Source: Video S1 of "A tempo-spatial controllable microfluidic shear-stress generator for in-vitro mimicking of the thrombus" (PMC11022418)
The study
The authors build a microfluidic chip that produces a wide range of fluid shear stress and use it to study how human umbilical vein endothelial cells (HUVECs) respond to physiological and pathological flow.

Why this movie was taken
It belongs to the short-term, high-shear test. HUVECs were grown towards confluence in a single straight channel (200 µm wide, 50 µm high) on a glass slide primed with fibrin, under slow medium flow (0.1 µL/min). On the microscope (10x objective, 37 °C, 5% CO2), flow was raised from 100 to 600 µL/min in steps of 100, giving 166.7, 333.4, 500, 666.7, 833.5 and 1000 dyn/cm2, 4 min each. Single panel, greyscale, no fluorescent marker mentioned; the channel runs horizontally and the focus is on cells on its floor. Red text gives the shear stress and time window (0-4 min to 20-24 min). The methods state one image every 2 min; the movie's exact frame interval is not given. Flow direction is not stated. Scale bar 50 µm.

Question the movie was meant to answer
Do the shape, number or attachment of the cells on the channel floor change as shear stress is stepped up, and if so, at which step and where in the channel?

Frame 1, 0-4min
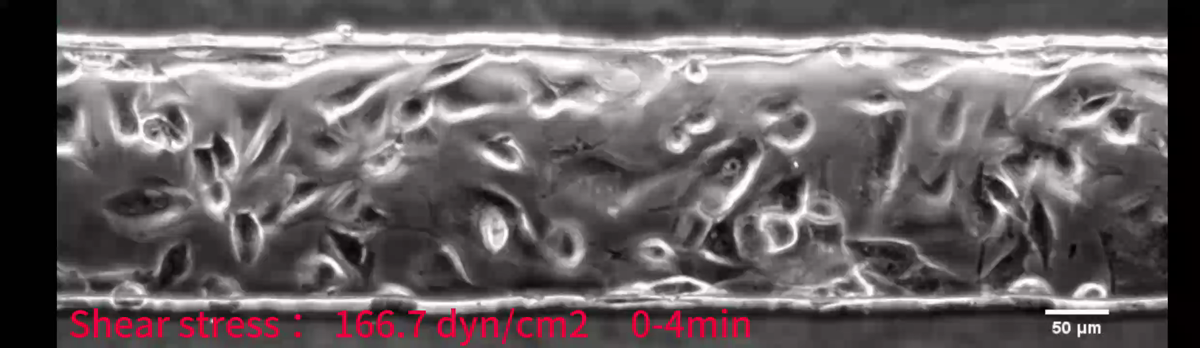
Human umbilical vein endothelial cells line the floor of this channel, a stand-in for a vessel's inner surface. Their integrins (probably αvβ3 in particular) grip the fibrin-primed glass and couple it to actin, while VE-cadherin junctions join neighbours. In other work, junctional complexes containing PECAM-1 sense flow, and arterial shear of roughly 10-70 dyn/cm2 aligns endothelial cells over many hours. Here the first step is already 166.7 dyn/cm2, and each step lasts only 4 min, so the test mainly asks whether existing adhesions and cytoskeleton hold, with little time for gene-driven remodelling.

At this step the floor is well populated and many cells remain anchored. Spread, spindle-shaped and polygonal cells point in mixed directions, many oblique or transverse to the channel, as expected after culture in very slow flow. In the close-up, one elongated cell lies flat enough to show what is probably its nucleus and nucleolus. Scattered among them are rounder cells with bright phase-type halos, so they stand taller and are probably less well spread; they should catch more drag and may detach first. Cells also hug both side walls, where shear in a rectangular channel is lower. With no pre-flow frame, I cannot tell whether this rounding preceded the flow.

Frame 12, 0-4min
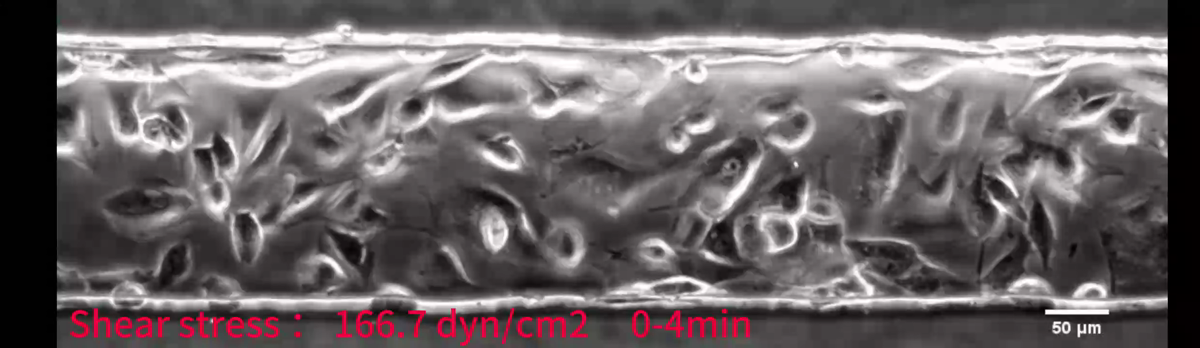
The endothelial cells show no response here because almost no biological time has passed: the same spread, spindle-shaped and rounded cells keep identical outlines and internal detail, as expected if one exposure from the 2-min series is held on screen. None detaches, retracts or turns toward the channel axis, but that cannot be read as resistance to 166.7 dyn/cm2. Whether the tall, haloed cells, which I expected to be the weakest, can hold on with their integrin bonds to the fibrin-primed floor is still untested.

Faster responses known from other work, such as calcium entry and nitric oxide release within seconds to minutes, would also be invisible here without a reporter. Unchanged shape therefore does not mean that the cells are not sensing the flow. These frames serve as the reference state; the next distinct exposure is the first that can show a response.

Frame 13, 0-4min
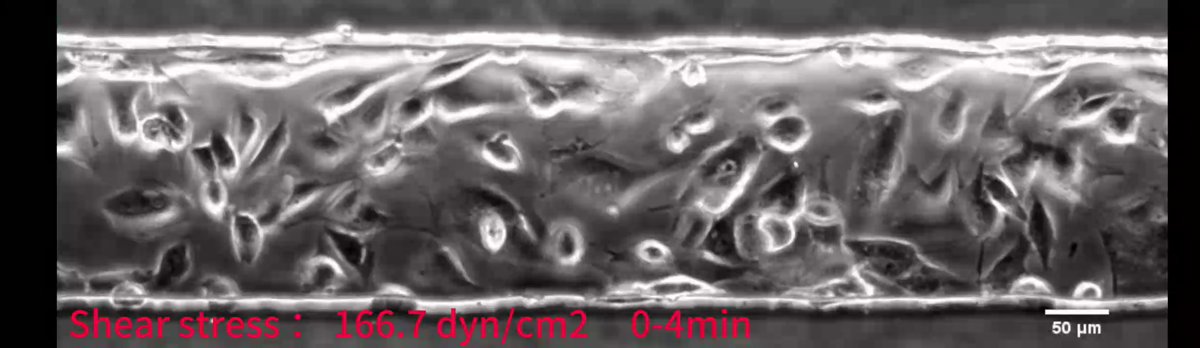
Some endothelial cells are now pulling in their edges while keeping their hold on the floor, the first visible shape change at 166.7 dyn/cm2. A small cell near one side wall loses its drawn-out margin and becomes a compact oval with a closed halo, so it probably stands taller. The large elongated cell's tapered end becomes blunt and rounded, while its nucleus-like region stays put. A rounded cell near mid-channel also looks more compact. A slight focus shift could sharpen halos, but would not easily explain these outline changes beside neighbours that barely alter.

Peripheral adhesions are probably letting go while central ones hold. Drag may be peeling the thin edges, or RhoA-ROCK-driven actomyosin contraction, which acts within minutes in other endothelial studies, may be pulling them in; these frames cannot separate the two. Rounding would expose a cell to more drag, yet I see no clear detachment and no turn toward the channel axis.

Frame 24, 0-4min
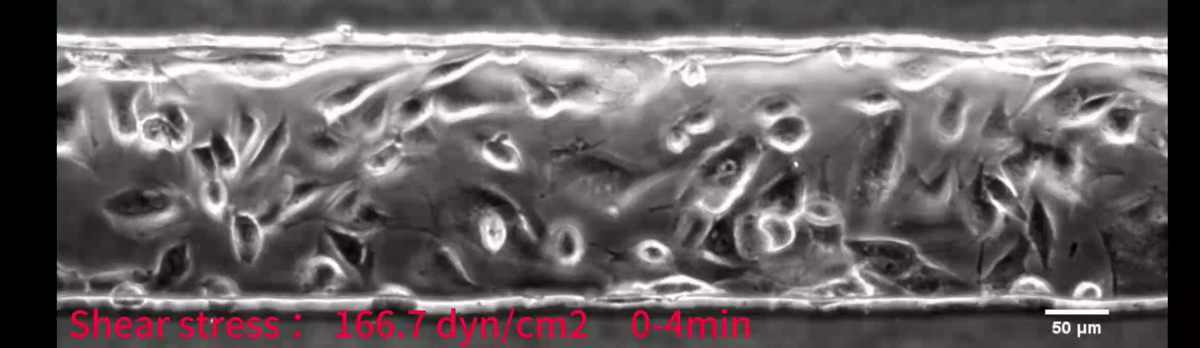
The endothelial cells keep the shapes they had after the edge retraction, with no further change. The large elongated cell keeps its blunt end and its nucleus-like region in place, the neighbouring rounded cells keep their outlines and halos, and none of them detaches, spreads again or turns toward the channel axis.

The match is so close that these frames show one exposure of the 2-min series held on screen, so they add no new evidence that the central adhesions are bearing the load at 166.7 dyn/cm2. They cannot show whether the retraction has stopped, whether contraction and adhesion have reached a balance, or whether edges are still drawing in between exposures. For the same reason, the lasting blunt end is not independent proof that the earlier change was real retraction rather than partly a focus shift; the next distinct exposure will test that.

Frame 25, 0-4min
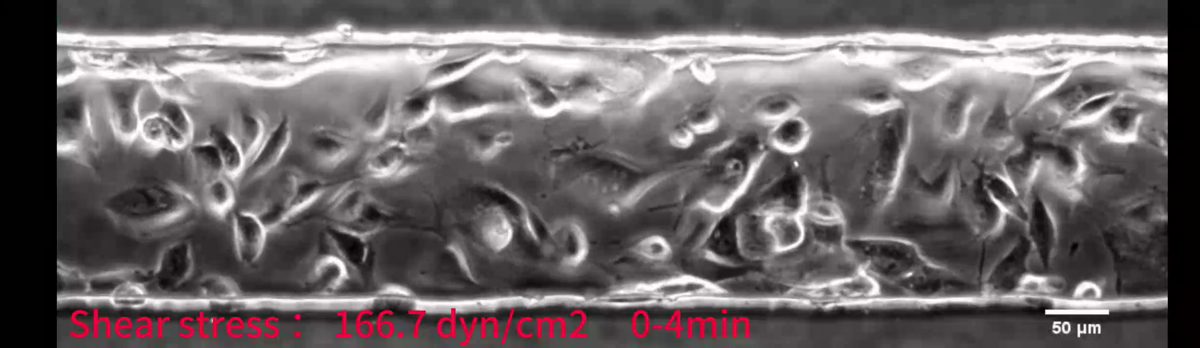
Endothelial attachment is now giving way locally at 166.7 dyn/cm2, while most of the layer holds. Near one side wall, a long, spread cell loses its bright margin and much of its outline, leaving barer floor, so it has probably detached or drawn back sharply. In mid-channel, a tall, haloed cell is reduced to a faint body with a small ring beside it, perhaps a bleb or a remnant after partial detachment. Another narrow, bright cell becomes broader and rounder in place, probably contracting or swelling as it loses peripheral grip. Many neighbours keep their position and sharpness, so a focus shift alone is unlikely.

Loss of a spread cell weakens my earlier idea that tall cells would go first; adhesion strength and junctional support probably matter as well as height. The large elongated cell also loses its halo along one flank, so its earlier blunt end was not a stable retracted state. I still see no general turn toward the channel axis.

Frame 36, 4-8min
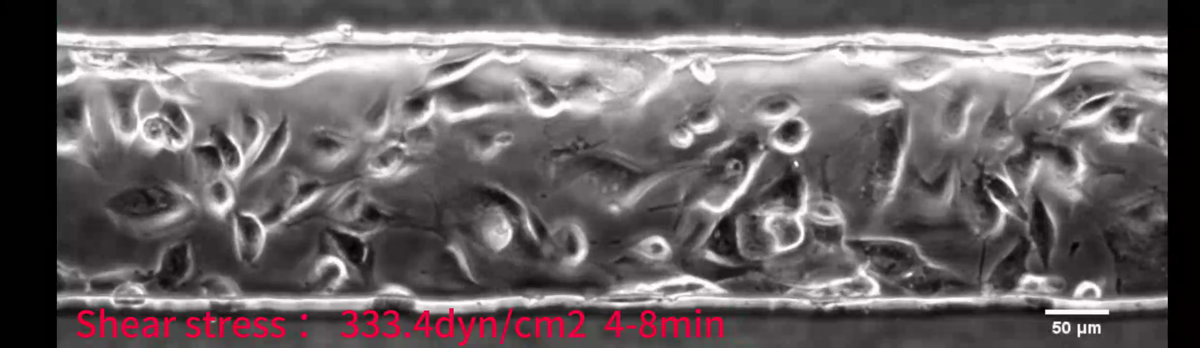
The endothelial cells show no visible response as the labelled shear doubles to 333.4 dyn/cm2: none of those that survived the first step detaches, rounds further or turns toward the channel axis. In the close-up, a haloed, teardrop-shaped cell keeps its tapered end, and the spread cells beside it and along the side wall keep their margins.

Doubling the flow should roughly double the drag on each cell almost at once, so the weakest adhesions could fail early. In other work, loaded integrin adhesions can also strengthen within seconds to minutes as force stretches talin and recruits vinculin, which might help these cells hold. However, even fine details match across the step, so this is probably the last exposure from 166.7 dyn/cm2, or one taken just as flow rose. It therefore gives a baseline for the new step, and cannot yet show that the cells withstand it.

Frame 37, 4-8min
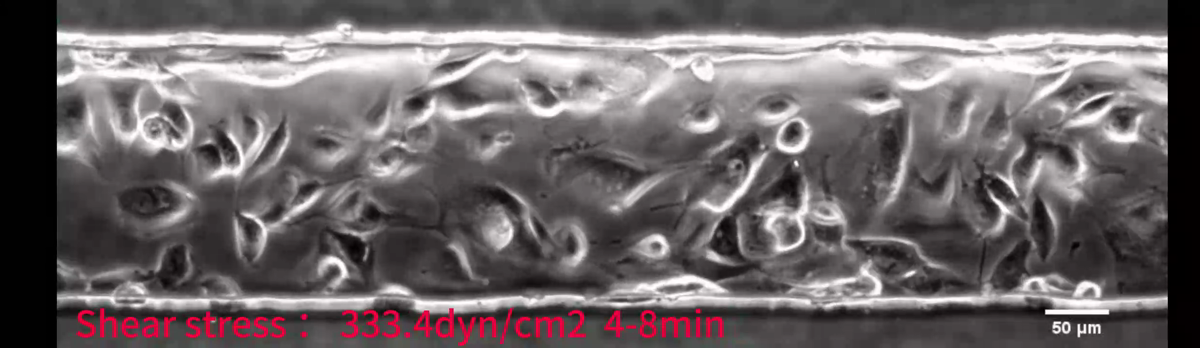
Endothelial cells are now letting go of the floor one by one at 333.4 dyn/cm2, so this looks like the first distinct exposure at the new step. A haloed, teardrop-shaped cell is gone, leaving bare floor, while the goblet-shaped cell beside it stays put. One of two touching rounded cells in mid-channel also disappears. Both had closed halos and little spread area, so they probably combined high drag with few adhesions. This partly restores my idea that tall cells are vulnerable, although one spread cell was lost earlier.

Other cells stay attached but draw in: a spindle-shaped cell near the lost one becomes a smoother oval, and a cell next to the gap pulls in its lower edge. Losing a neighbour may release tension across shared contacts, or drag and actomyosin contraction may each be acting directly. A thin strand spanning the gap is perhaps a tether or retraction fibre. Most cells hold, and none clearly turns toward the channel axis.

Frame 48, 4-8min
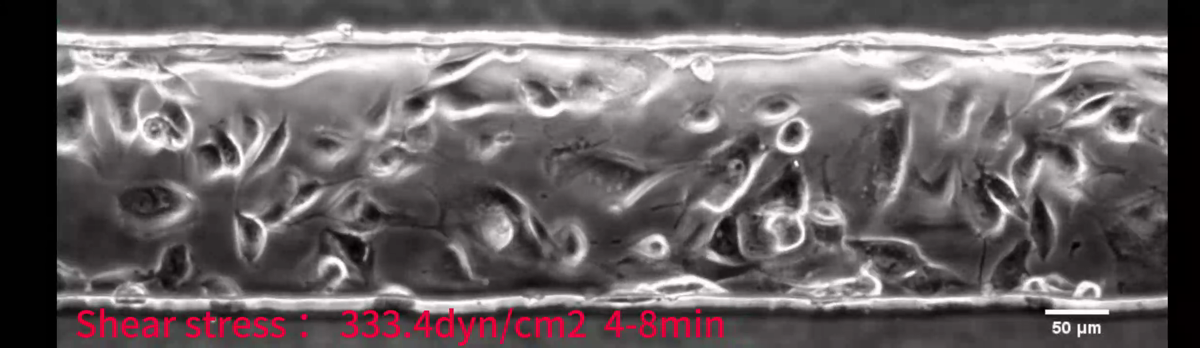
The endothelial cells that survived the last round of losses show no further visible change at 333.4 dyn/cm2. The smoothed oval cell keeps its outline, the clustered cells beside the gap keep their margins, and the thin strand running down to the tapered cell below is still intact. No cell detaches, spreads into the bare floor or turns toward the channel axis.

Even internal detail in the oval cell matches, so these frames are probably one exposure held on screen and add little evidence that the cells withstand this load. They therefore cannot tell a layer that has shed its weakest members and steadied from one still losing adhesions between exposures. Nor does the strand's persistence show whether it is a tether under tension or a passive retraction fibre. The next distinct exposure should help separate these possibilities.

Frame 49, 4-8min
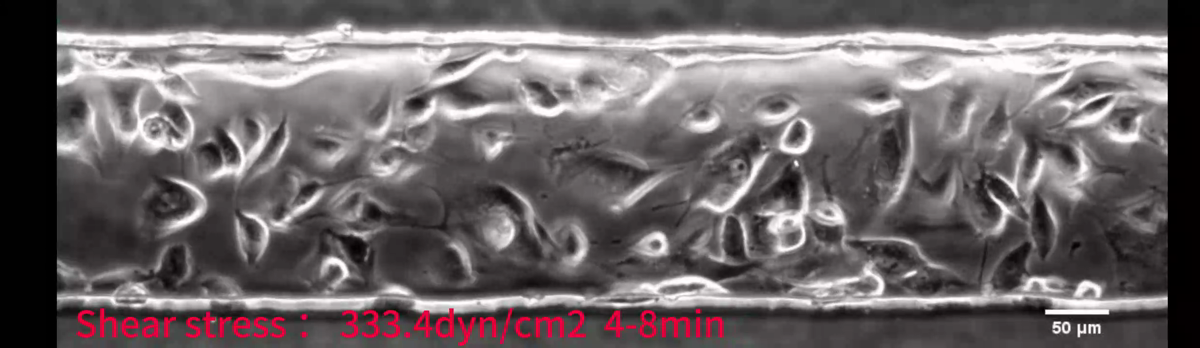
The surviving endothelial cells are still losing or rearranging their edge adhesions at 333.4 dyn/cm2, so shedding the weakest members did not leave a settled layer. The smooth oval cell has become a blunt dome: one end draws in by roughly 15-20 µm, while the opposite margin advances roughly 10-15 µm along the channel behind a bright crescent. Much of its body therefore seems to have slid, and not only shortened. Drag could push it that way if flow runs toward the crescent, but asymmetric actomyosin contraction would look similar, and flow direction is not given.

Elsewhere, a slender curved cell near the lower wall becomes a rounded oval, and the tall mid-channel cell shrinks to a smaller haloed body as a nearby cell becomes more block-shaped. Most cells keep sharp outlines, which argues against focus shift alone. The thin strand survives, so it is held at both ends, though its tension remains unknown. One small, bright, probably rounded cell on a side wall is lost, so shelter there is not complete. I see no general alignment; rounding and sliding outweigh detachment here.

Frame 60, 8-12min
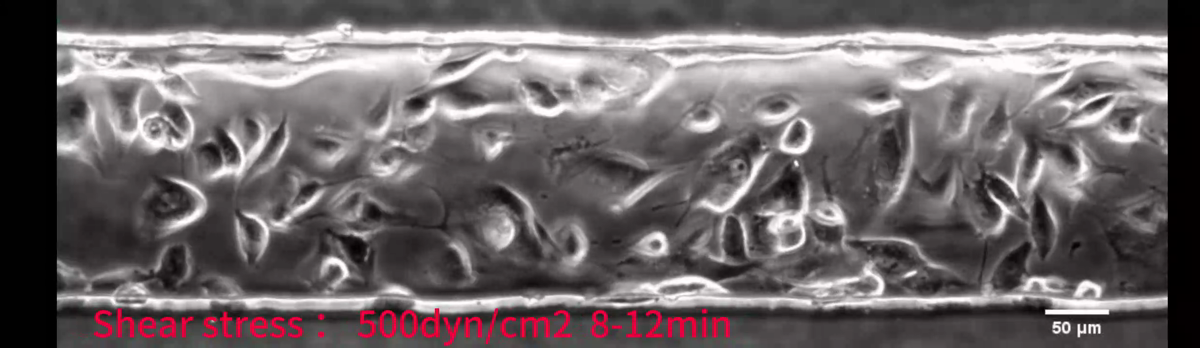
The endothelial cells show no visible change as the label moves to 500 dyn/cm2. The dome-shaped cell keeps its bright crescent and faint opposite margin, the thin strand to the tapered cell still spans the gap, and the cell by the side wall keeps its slender process. None detaches, rounds further or turns toward the channel axis.

As at the previous step, even internal detail matches, so this is probably the last exposure from 333.4 dyn/cm2 carried under the new label, and not evidence that the adhesions resist the higher load. It does give a baseline: many cells are still attached, but several have already drawn in and now sit beside bare floor. With less spread area and fewer neighbours to share load, these are probably the ones most at risk, unless their remaining adhesions have strengthened. The next distinct exposure can test that.

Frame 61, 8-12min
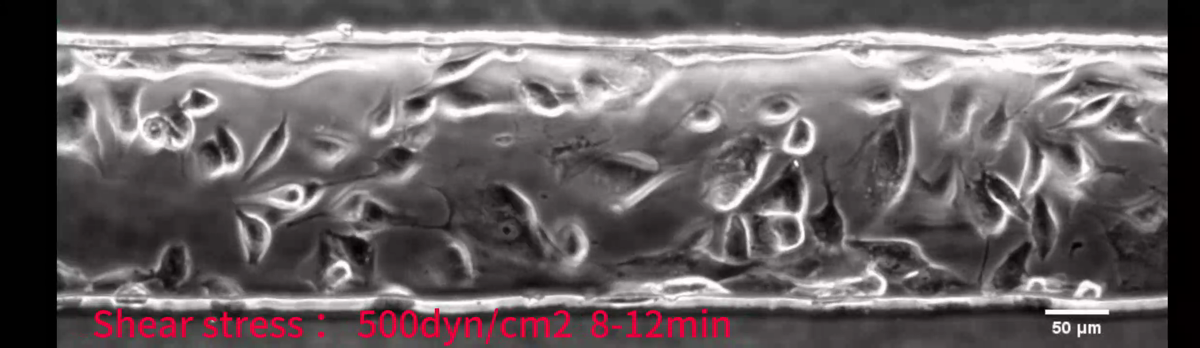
Endothelial cells are now coming off in several places at 500 dyn/cm2, in the first clearly distinct exposure at this step. The dome-shaped cell has left bare floor, as its retraction suggested it might, and the teardrop-shaped haloed cell in the lower mid-channel is gone too. A small cell in the upper mid-channel leaves only a ring, perhaps a membrane remnant. The thin strand has disappeared along with one of the clustered cells above it, so it was probably a process of that cell.

In the close-up, a bright rounded body vanishes and a flat cell with a clear nucleus and nucleolus remains. The body was probably a second cell resting on the first, held by weak cell-cell contacts while the lower cell keeps its integrin grip on the fibrin-primed floor; a collapsed bulge of the same cell is also possible. Nearby, a spread cell's margin broadens and brightens, perhaps lifting. Other survivors round up, but many spread cells and those along the walls hold, without general alignment.

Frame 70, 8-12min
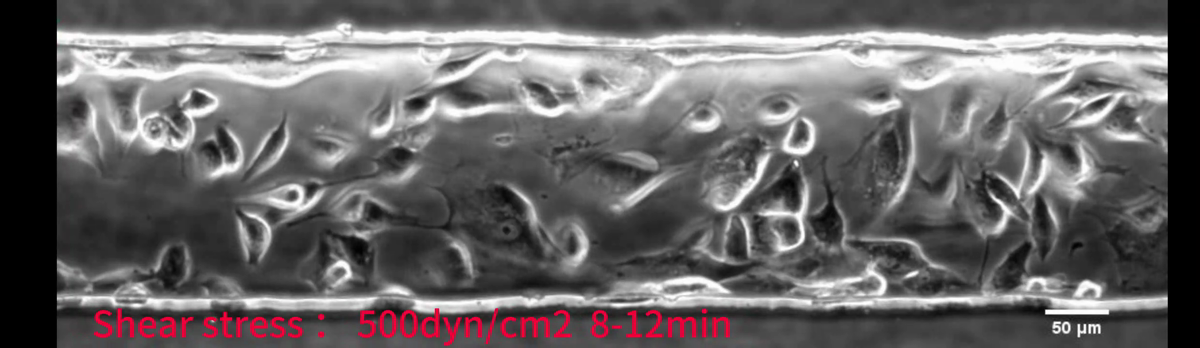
The endothelial cells left after the last losses show no further visible change at 500 dyn/cm2. The flat cell that lost its rounded companion keeps its clear nucleus and nucleolus, and no cell detaches, rounds further or turns toward the channel axis. In the close-up, a dark, compact cell near a side wall still stands at the edge of a bare patch, joined by short, thin processes to flatter neighbours along the wall. Those contacts, and the lower shear expected near a side wall, probably help it stay.

No cell extends a lamellipodium into the bare floor. Endothelial cells in other work close gaps over hours, so repair would not be expected here. As before, these frames probably hold one exposure, so they cannot show whether the remaining adhesions are steady or still failing at this load.

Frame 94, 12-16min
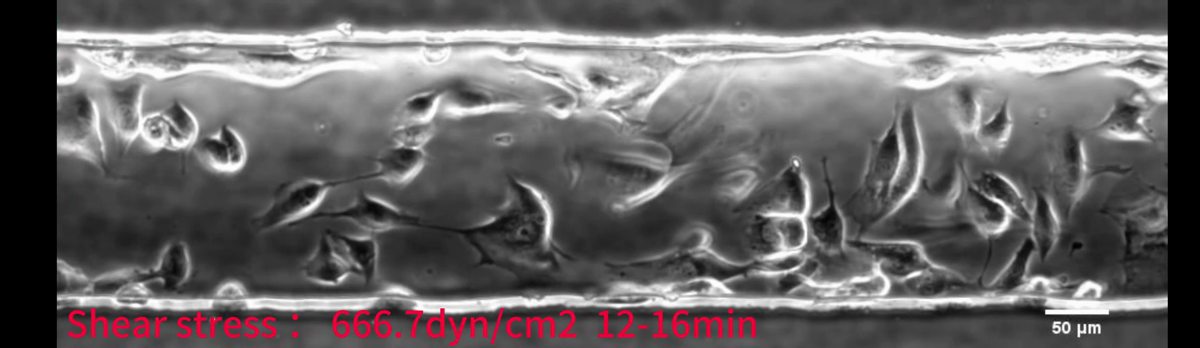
Endothelial cells are being stripped from the floor faster than before, mostly while the label still reads 500 dyn/cm2, so the calm in the last note was not stable adhesion. In that larger wave, the goblet-shaped cell, the haloed teardrop-shaped cell, a large granular cell in mid-channel and several rounded neighbours disappear. A smaller wave around the switch to 666.7 dyn/cm2 removes a slender spindle and a haloed oval cell, while a cell on the side wall rounds up.

Where haloed cells leave, flatter, darker cells remain beneath or beside them, supporting the idea that some rounded cells rested partly on others with weak grip. The flat nucleated cell holds on but pulls in to a concave-edged, pointed shape, joined to its neighbour by a thin strand. Its adhesions have probably been reduced to a few anchor points, with actomyosin tension or drag drawing the edges between them. Some survivors now lie along the channel axis, but selective loss and retraction could explain this without active alignment.

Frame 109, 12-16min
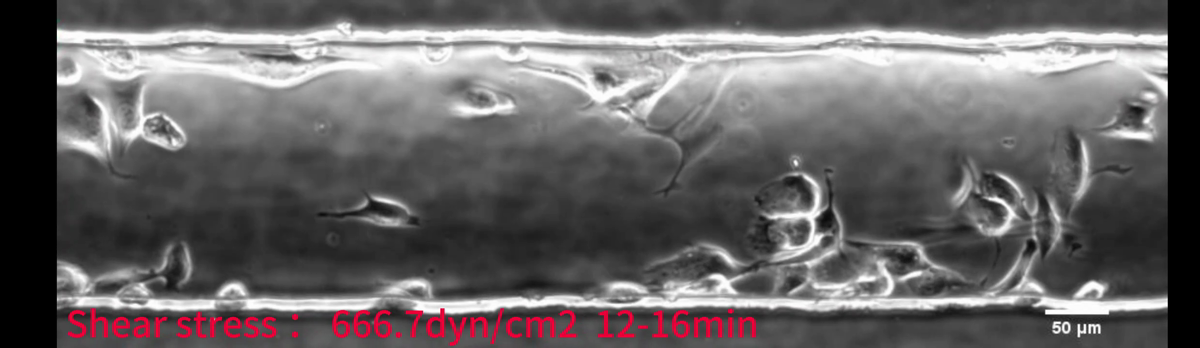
Endothelial detachment now clears much of mid-channel in two waves under the 666.7 dyn/cm2 label. The first removes an arched cell that already looked partly lifted, a pair of long cells and several others. The flat nucleated cell first piles up behind a bright, bulging margin, as the earlier dome-shaped cell did, then leaves in the second wave with most of the linked chain beside it. Its spindle-shaped neighbour stays, so their strand did not pull both away; the strand probably broke or retracted.

Survivors mostly hug the side walls or sit in clusters, where lower wall shear, shelter and shared contacts probably help. Even there, a cell near the wall draws in its tapered process and two clustered cells round up. Where the arched cell left, a thin forked process persists, perhaps a wall cell's extension or a retraction fibre still gripping the fibrin-primed floor. Most bright margins face the same way along the channel, consistent with drag, though uneven illumination could mimic this.

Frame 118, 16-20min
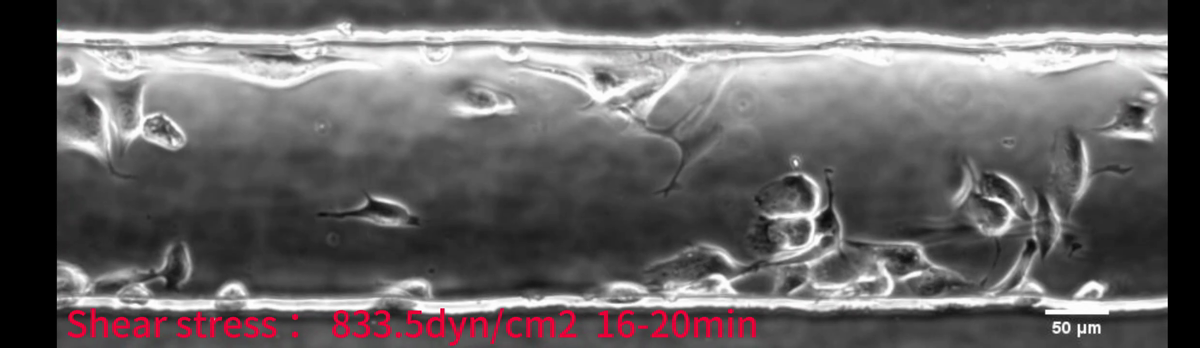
The surviving endothelial cells show no visible change as the label moves to 833.5 dyn/cm2. The two rounded cells keep their place in the cluster by the side wall, the forked process near mid-channel keeps its branched tip, and no cell detaches, rounds further or turns. As at earlier steps, this is probably the last exposure from 666.7 dyn/cm2 under a new label, so it is a baseline and not proof of resistance.

The baseline does show what kind of cell has lasted this far. A lone spindle in mid-channel has no visible neighbour, so its own adhesions to the fibrin-primed floor, probably integrin-based, must hold it without junctional support. Its low, narrow body lies roughly along the channel, which should limit drag. Shelter and shared contacts therefore help explain the wall cells and clusters, but are not required. The two tall rounded cells in the cluster look more exposed and are probably among the next at risk.

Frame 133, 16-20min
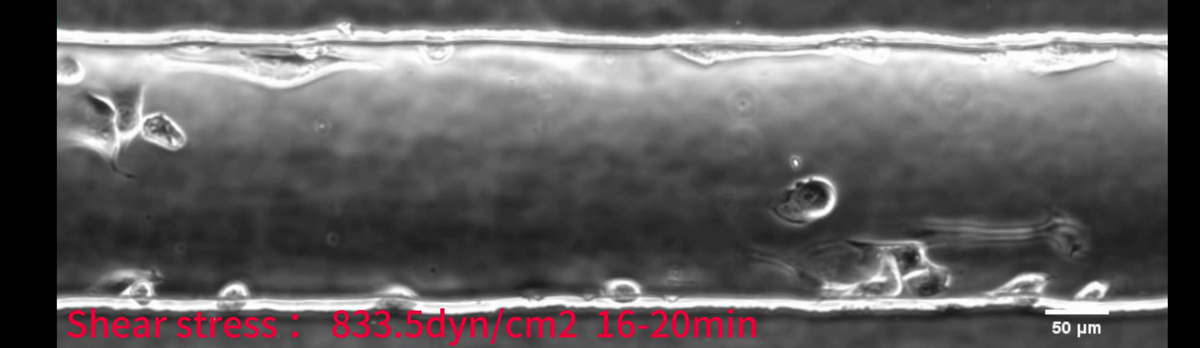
Endothelial cells are now lost in two waves at 833.5 dyn/cm2, leaving the channel floor almost bare. The first wave takes the lone spindle, so its low, axial shape and solitary grip only delayed failure. It also removes the rounded cluster toward the lower wall and a wall-spread cell together with its forked process, which supports that process being the cell's extension.

The second wave removes the haloed oval cell, a tall cell with a bright margin, and the lower of the paired rounded cells with its dark, strand-like neighbour. The upper partner, which I had ranked among the most at risk, stays, rounding into a compact body around what is probably its nucleus. Losing cell-cell contact probably released its flattened shared edge, while a few integrin adhesions still hold.

Blurred strands along the channel stand out once the cells beside them leave, but fainter ones already ran past those cells at 666.7 dyn/cm2, so they are not simply left by this loss. Their defocus suggests that they lie off the floor: they could be membrane tethers, a lifted fibrin strand, or part of a cell on the channel roof. Most survivors hug the side walls, where wall shear should be lower.

